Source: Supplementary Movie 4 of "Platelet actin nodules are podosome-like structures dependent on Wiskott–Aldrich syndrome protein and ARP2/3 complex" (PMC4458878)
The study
The authors use super-resolution, electron and live-cell microscopy to study actin nodules, small F-actin structures seen in platelets during early spreading, and test the role of WASp using platelets from patients and mutant mice.

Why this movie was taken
It is part of the tests of platelet behaviour under flow. Whole blood from wild-type mice (left panel) or WASp knockout mice (right panel) was pre-incubated with the fluorescent dye DiOC6 (spelled DICO6 in the caption), and perfused at 37 °C through glass capillaries coated with Horm (fibrillar) collagen, at a shear rate of 3,000 per second, for 1.5 min. The greyscale signal is the dye in blood cells; it does not show actin or nodules. WASp knockout mice are known to have a reduced platelet count with normal platelet size. The printed clock (min:s) runs from 00:00 to 01:28 over 35 frames, about 2.6 s apart if evenly spaced. Scale bar 20 µm. Flow direction, and whether 00:00 is the start of perfusion, are not stated.

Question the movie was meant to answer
How do platelets adhere and accumulate on collagen under high-shear flow, with and without WASp?

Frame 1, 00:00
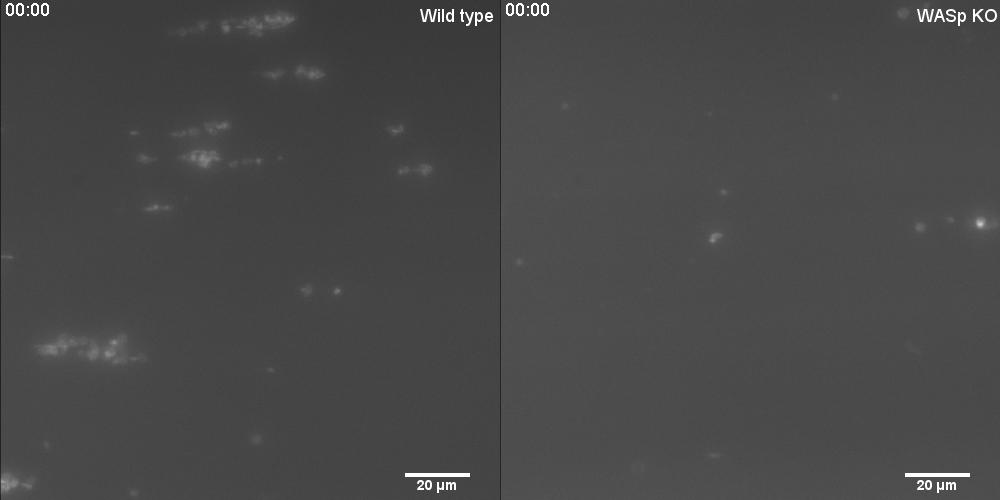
Platelets are carried along a collagen-coated wall in whole blood, where unlabelled red cells push them outward and DiOC6 marks platelets and any leukocytes. At 3,000 per second, work in other systems shows that capture depends on von Willebrand factor binding to collagen and tethering platelets through GPIb. GPVI and integrin α2β1 then engage collagen, and GPVI signalling releases ADP and thromboxane. These activate αIIbβ3, which links new platelets to those already attached. WASp, which drives Arp2/3 actin branching, could act in spreading or in stabilising contacts against drag, and the experiment asks whether its loss changes adhesion or accumulation.

The wild-type wall already carries aggregates, so capture began before this frame. The largest is roughly 35 µm long and made of many platelet-sized bright units, far more than one mouse platelet could span. The aggregates share one long axis, probably set by flow, by collagen fibres, or both. The WASp-null wall holds mostly scattered single spots and one or two compact brighter bodies, perhaps small clusters or a leukocyte. Fewer circulating platelets could alone produce this gap, as could a different start time or patchy collagen, so it does not yet show an adhesion defect. One frame also cannot separate firmly attached cells from transient ones.

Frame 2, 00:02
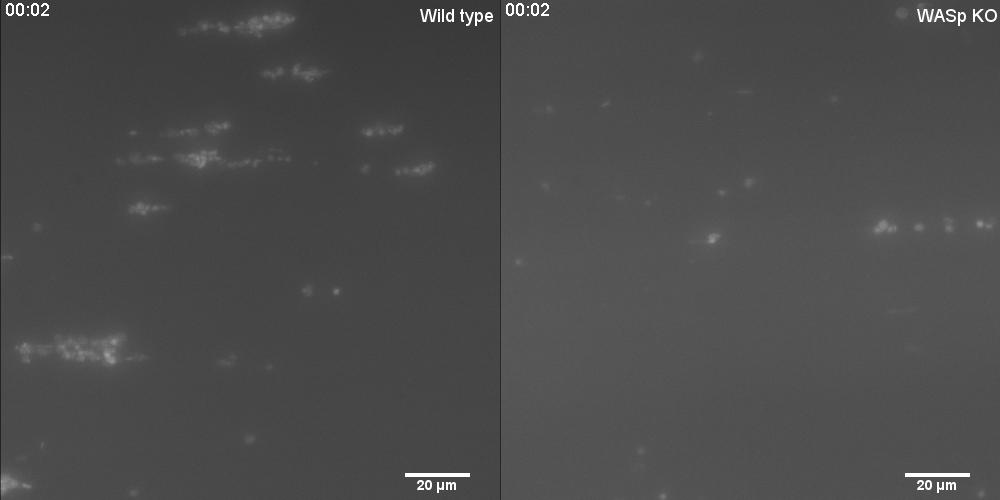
The wild-type aggregates are growing by recruiting platelets onto and beside those already attached, while the WASp-null wall is also capturing cells. The largest wild-type aggregate lengthens from about 35 to 40 µm and fills with more platelet-sized units. Part of that lengthening may be movement: the group at its tip now sits about 6 µm farther out, joined by a thinned stretch, so drag may have slid loosely held platelets along the wall. Several smaller aggregates extend 5 to 8 µm from the same end, although two also add cells at the other. This fits recruitment through αIIbβ3, helped at this shear by GPIb and von Willebrand factor in other work [PMC6763557], probably at the downstream end, though flow direction is not given.

WASp-null cells can still attach: several spots stay in place, new ones appear, and a bright cluster of about four units arrives in line with earlier spots, roughly 11 µm from the nearest. The bright body near the field edge fades to a dimmer pair, so part of it left and could have fed that cluster; landing preformed from the blood is equally possible. Faint streaks along the aggregates' shared axis are probably cells moving or stretched by drag, which favours flow as its cause. Initial capture is therefore not abolished without WASp, but fewer circulating platelets could still explain the sparser deposit.

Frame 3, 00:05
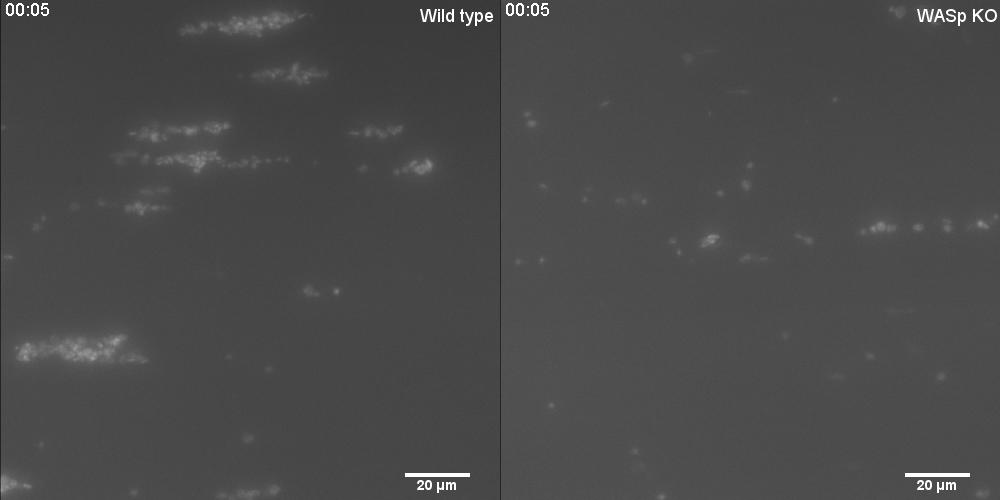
WASp-null platelets are now holding on as well as arriving. The bright cluster that appeared at 00:02 and the spots in line with it keep their positions, so they resist drag for at least one interval. About one dimmer unit joins the cluster's end, another lands near the last spot in the row, and new single cells and pairs appear elsewhere. One streak shifts only about 1 µm, so it is probably a tethered cell stretched or wavering in flow rather than one passing by. Adhesion and small-scale recruitment therefore occur without WASp, though the deposit remains much sparser than in wild type.

Wild-type platelets are accumulating fast: the dye signal on the wall rises by nearly half in this one interval. The largest aggregate stays near 40 µm and fills in, while several others extend by up to about 4 µm or fill gaps toward the same end, and their opposite ends stay fixed. A new string roughly 20 µm long appears on previously almost bare wall. This keeps recruitment at the downstream end as my best guess. Lower platelet count remains an alternative to defective recruitment in the WASp-null blood.

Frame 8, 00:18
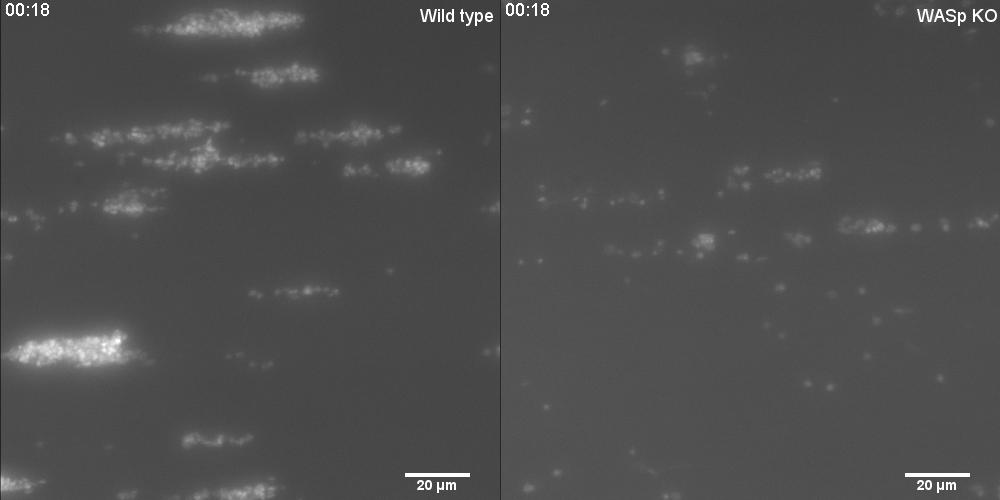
Wild-type platelets are now turning chains into thick thrombi. The largest aggregate triples its dye signal from 00:05 and its gaps close until single cells blur together, so platelets are probably stacking above the first layer. Its growing end reaches the edge of the field by 00:18, so its further lengthening cannot be followed. Neighbouring aggregates also fill in, and single cells or pairs become rows 20 to 28 µm long, mostly from the same end.

Newly caught cells now indicate which way flow pushes. A WASp-null streak slides about 11 µm toward the usual growing end from 00:05 to 00:13, then stops and holds, and a wild-type cell creeps about 5 µm the same way. In other work platelets translocate on von Willebrand factor through GPIb before arresting [PMC6763557]. The growing end is therefore very probably downstream, where attached cells may shelter new arrivals.

Without WASp, many cells and rows hold position for 13 seconds, so stable attachment is possible. One cluster lengthens from about 10 to 17 µm from its downstream end, and a new row of similar length assembles from 00:07. A compact body appears abruptly by 00:18, perhaps a preformed cluster or leukocyte. These deposits stay mostly thin, and isolated cells keep landing. The gap is largest in build-up, though fewer platelets could also slow that.

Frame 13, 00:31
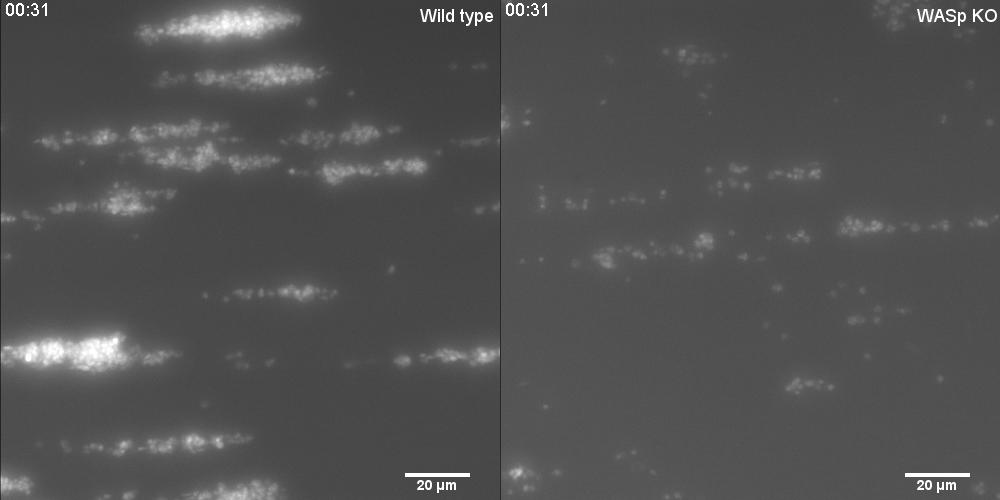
Wild-type thrombi are growing along the wall as well as thickening, because attached platelets keep capturing new ones. The bottom row lengthens from about 22 to 58 µm almost entirely from its downstream end, with the opposite end fixed, and several neighbours extend the same way. It does so partly by leaps: small groups land ahead of the row and the space between then fills, as expected if slower flow behind the row favours capture. The largest aggregate also gains a short chain at its upstream end. Another row enters from the field edge as a few cells already visible there by 00:15. Its tip advances in steps from about 5 µm into the field at 00:23 to 15, 21 and then over 30 µm at 00:31, after a compact group lands ahead of it at 00:28. That pace resembles the bottom row's, so recruitment onto an aggregate outside view is enough to explain it, although the group ahead may have arrived preformed.

Without WASp, platelets also recruit at the downstream end: two cells become a row of about 15 µm, and a brighter cluster forms at the end of another row by 00:31. The compact body loosens into separate units, so it was a platelet cluster rather than a leukocyte. Yet the longest-held clusters barely thicken, so build-up remains the main difference, with lower platelet supply still a possible cause.

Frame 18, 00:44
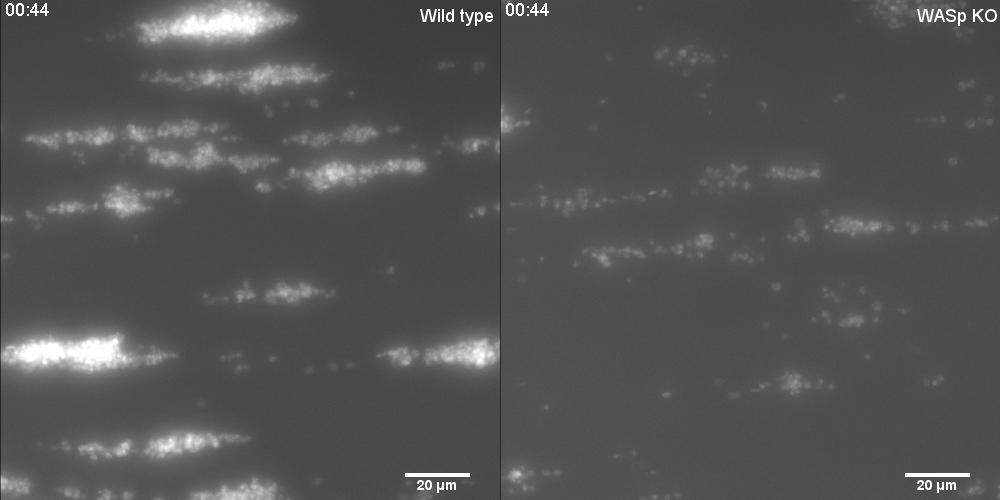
Wild-type platelets are now building depth quickly. The row that entered from the field edge becomes a dense thrombus within 13 s, gaining about two and a half times its dye signal and roughly doubling in width while extending from about 31 to 38 µm into the field. This steady gain points to continuing recruitment onto attached platelets. The bottom row nearly doubles its signal and the middle row gains about 40%, so they also recruit, mostly by thickening rather than lengthening. Between their masses, thin linking cells disappear and gaps show. Those links may have detached, slid or been drawn in by actomyosin contraction; the movie does not separate these.

WASp-null clusters are also growing, so I should soften my 00:31 view that they barely thicken. The lowest row lengthens from about 15 to 26 µm and gains a thicker core, and others fill gaps or extend downstream as wild-type rows do. Single cells also hold firmly: of 37 isolated cells attached at 00:13, 36 were still in place at 00:39. Adhesion to collagen and recruitment between platelets thus continue without WASp, but these deposits remain loose and dim. Low platelet supply could slow build-up; weaker platelet-to-platelet stabilisation is possible but is not shown by cells leaving.

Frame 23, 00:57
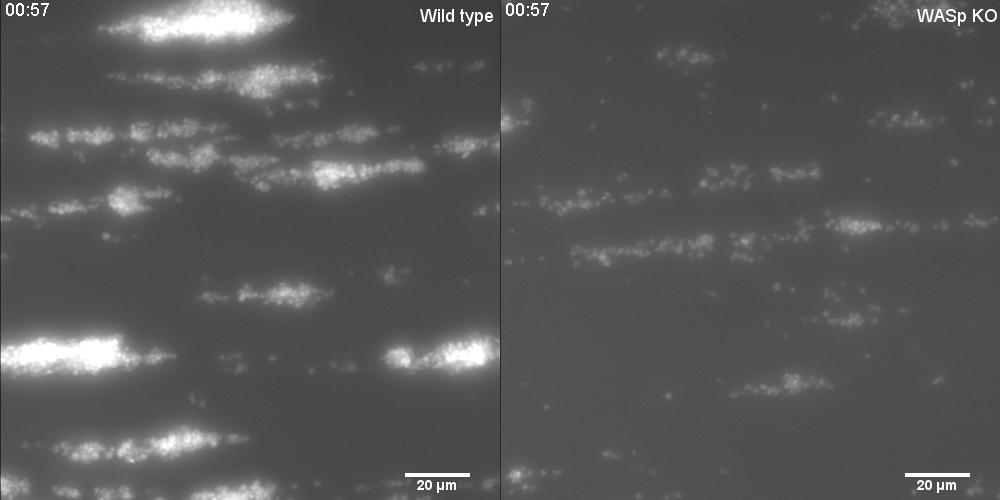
Wild-type platelets are adding most to the thrombi that are already large, which fits positive feedback: more activated platelets offer more αIIbβ3-binding surface and probably release more ADP and thromboxane. The four largest deposits take about two-thirds of the new dye signal. The dense field-edge thrombus takes the largest share, about a quarter, although it barely lengthens, so it is mainly gaining depth. The largest thrombus keeps brightening with its downstream end out of view, and the second-largest grows a tail of about 10 µm downstream. Two neighbours lengthen similarly, one linking to a nearby small cluster, while their opposite ends hold. One lone cell becomes a loose group, so capture also continues on nearly bare wall. The gaps I noted at 00:44 in the bottom and middle rows refill, so that separation was temporary. A tapered cluster near the other edge rounds up and brightens, consistent with packing or contraction.

WASp-null platelets mainly join clusters sideways: gaps fill along the longest line, where a compact group lands by about 00:52, and another row extends about 12 µm downstream. A new loose row also grows from about 9 to 23 µm on nearly bare wall. Some deposits rearrange, and none gains comparable depth. Lower platelet supply remains sufficient to explain this.

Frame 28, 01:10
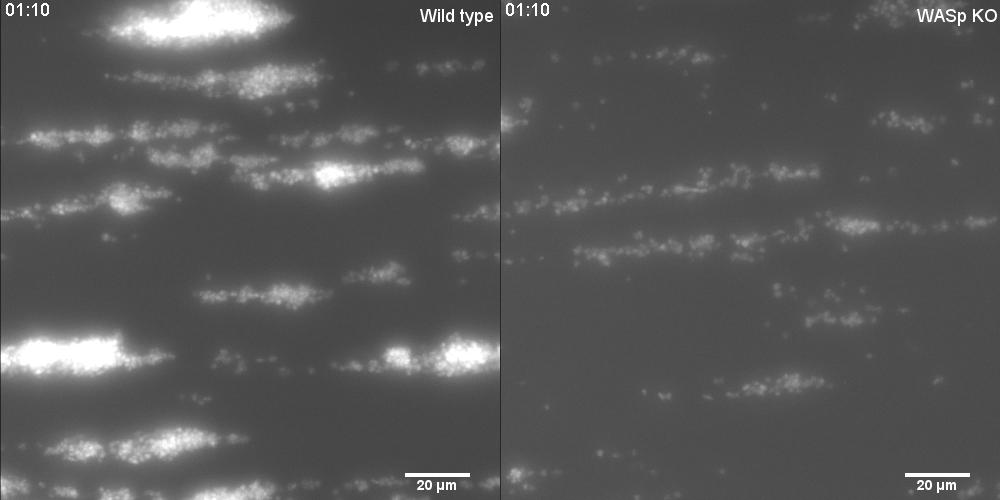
Wild-type platelets are now seeding wall that was nearly bare while still feeding the large thrombi. A loose group doubles from about 10 to 20 µm and roughly triples its dye signal, and a few cells chain onto the rounded cluster near the field edge, both downstream while their opposite ends hold. A short row forms from 00:59 and another group appears by 01:07. This favours capture in slower flow behind attached cells, helped probably by local ADP and thromboxane. Small deposits thus grow fastest for their size, but the three largest thrombi still take nearly half of the new signal, even though saturation hides part of their gain. The very largest cannot be judged by length because its downstream end lies outside the field. One mid-sized thrombus also brightens at its core.

WASp-null platelets bridge a gap in their upper line in a single step: at 01:10 a bright body about 11 µm long, with a thick downstream head and a thin trailing tail, fills most of a gap about 7 µm wide. It is probably a preformed cluster or a large cell stretched by drag, so joining here need not mean one-by-one recruitment. Two other rows extend downstream more gradually. These deposits remain thin. Impaired stabilisation could limit depth, as could scarce platelets.

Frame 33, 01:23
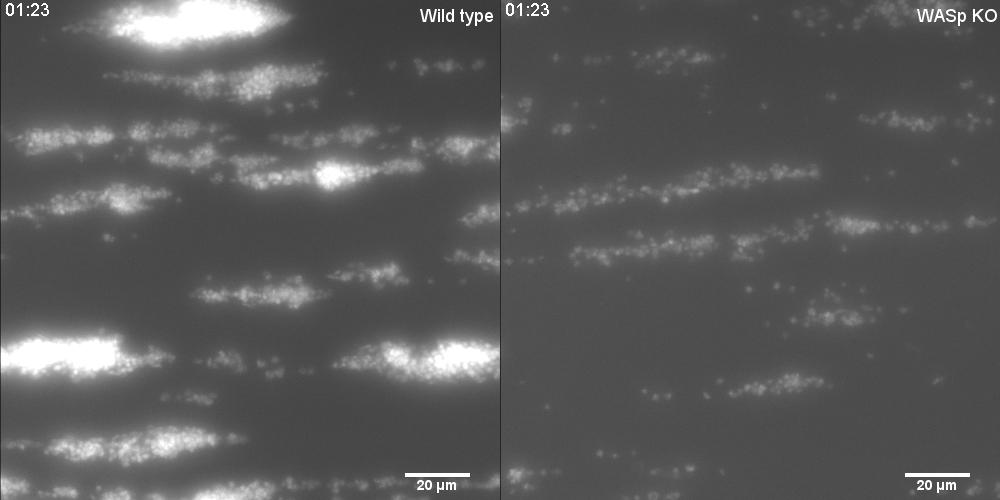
Wild-type platelets are now fusing neighbouring deposits into larger thrombi. Near the field edge, they fill a gap of about 7 µm between the rounded cluster and a denser thrombus, starting along one side and closing it by about 01:18-01:20, to leave one body that, with its leading chain, is at least 50 µm long. The two masses keep their positions, so recruitment explains this join better than contraction or sliding. Activated platelets on both sides probably supply αIIbβ3-binding surface and agonists, while the gap may be sheltered from flow. The fill extends the thrombus downstream, and two smaller rows gain roughly 5 µm at that end. This fusing thrombus alone takes about a third of the new dye signal in the field, so growth has concentrated where two activated deposits face each other.

WASp-null platelets also bridge groups: the upper long line fills most of its remaining gaps, and one loose cluster becomes fuller. Joining therefore does not require WASp, but the line stays only a few cells wide. Scarce platelets or poor stabilisation could limit its depth.

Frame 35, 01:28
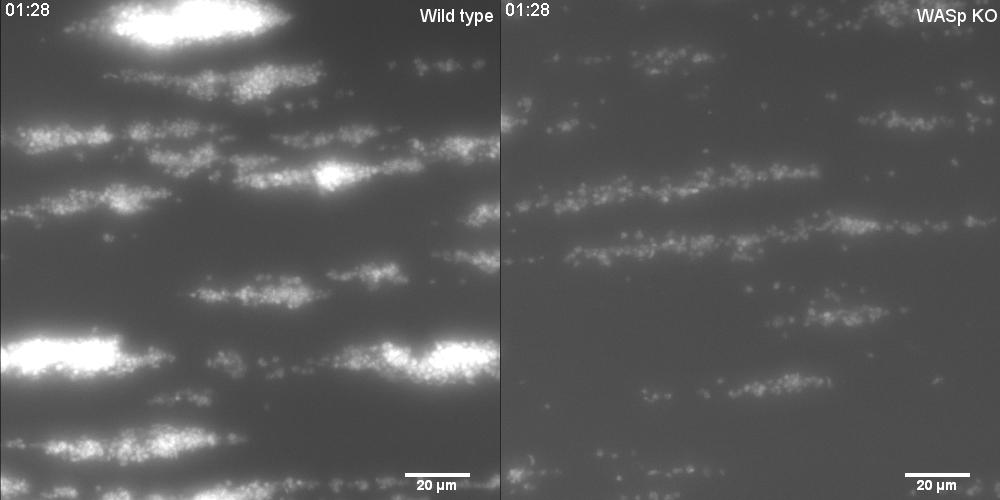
Both genotypes are still recruiting platelets as the movie ends, so neither deposit has reached a stable size. In wild type, the fused thrombus near the field edge sends a thin chain about 8 µm downstream, almost reaching loose cells already on the wall. Two small rows gain roughly 4 µm at the same end, while the largest thrombi keep their visible outlines. Capture in sheltered flow beside activated platelets remains the likeliest cause. WASp-null platelets close the main gap of about 4-5 µm in the lower long line, making it nearly continuous, and a loose cluster becomes a fuller, more elongated row.

Over the whole movie, WASp-null platelets adhere, hold and join, spreading from well under 1% to nearly 10% of the wall, but the signal per covered area hardly rises, so they stay close to a single layer. Wild-type deposits covering about that much wall, near 00:15-00:18, were already about 1.4 times brighter per area, although single platelets are equally bright in both. Stacking therefore lags even when the covered area is matched. Low count could still contribute, because slower arrival gives weaker release of agonists; weaker stabilisation through defective actin remains possible. Separating the two would need matched platelet counts and replicate fields.

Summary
Platelets in flowing blood are captured on collagen, and attached platelets then capture more. In other systems, VWF–GPIb tethering, GPVI signalling, released ADP and thromboxane, and αIIbβ3 bridging drive these steps at high shear; none is labelled here.

Wild-type platelets had already formed aggregates at 00:00. They extended them into rows by 00:05 and stacked into thick thrombi by 00:18–00:44, when glow from the densest masses blurred single cells. They then seeded smaller deposits (01:10) while still feeding large ones, and joined neighbours, closing a gap of about 7 µm near the field edge by 01:20.

WASp-null platelets began as scattered cells. They held position from 00:02–00:05, formed loose clusters by 00:44, and bridged these into two long, nearly continuous lines by 01:28, only a few cells wide. Some growth came abruptly, as whole clusters or elongated bodies landing between frames (00:02, 00:18, 01:10). Both genotypes were still recruiting at the end. WASp is therefore not essential for attachment or for platelets to gather beside one another, but the null deposits stayed thin.

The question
The movie answers partly. Wild-type platelets adhere, extend mostly from one end, thicken and fuse (00:05, 00:44, 01:28). WASp-null platelets adhere firmly: almost every isolated cell on the wall after 00:13 was still there 26 s later. They also join into lines (01:10, 01:28), but build far less depth. This is not only a matter of a late start. When about 9–10% of the wall was covered (near 00:15–00:18 in wild type, 01:28 without WASp), wild-type deposits were already about 1.4 times brighter per covered area, although single platelets were equally bright.

The cause remains open. WASp loss could weaken platelet–platelet stabilisation, but a low platelet count also slows arrival and agonist release. In the companion recording on fibrinogen at 600 per second, the wild-type wall fills while WASp-null cells stay scattered and many are lost within 26 s, so retention may depend on the surface. Each genotype is one field, saturation hides wild-type depth, and actin is unseen, so nothing here links the difference to nodules.

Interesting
1. Deposits in both genotypes grow mainly toward the side to which newly caught cells slide, one of them by about 11 µm before stopping (00:05–00:13). Growth is therefore very probably downstream, where flow may be sheltered and agonist-rich. The polarity is fairly certain despite exceptions; its cause is not. Reversing flow, or blocking P2Y12 and thromboxane, would test it.

2. Some wild-type rows stay thin, with single cells resolvable from 00:44 to 01:28, while nearby thrombi thicken in the same blood. Bulk supply alone therefore cannot set depth within a field; local collagen, earlier start or agonist release may. I am confident of the contrast. Imaging collagen, calcium and thrombus height together would help explain it.

3. WASp-null platelets fill two long lines tilted slightly from the main axis, as a few wild-type rows also are. They may be following collagen fibres, with fibre contact shaping these deposits more than stacking does. This is a tentative guess. Fibre imaging, with platelet counts matched between genotypes, would test it.

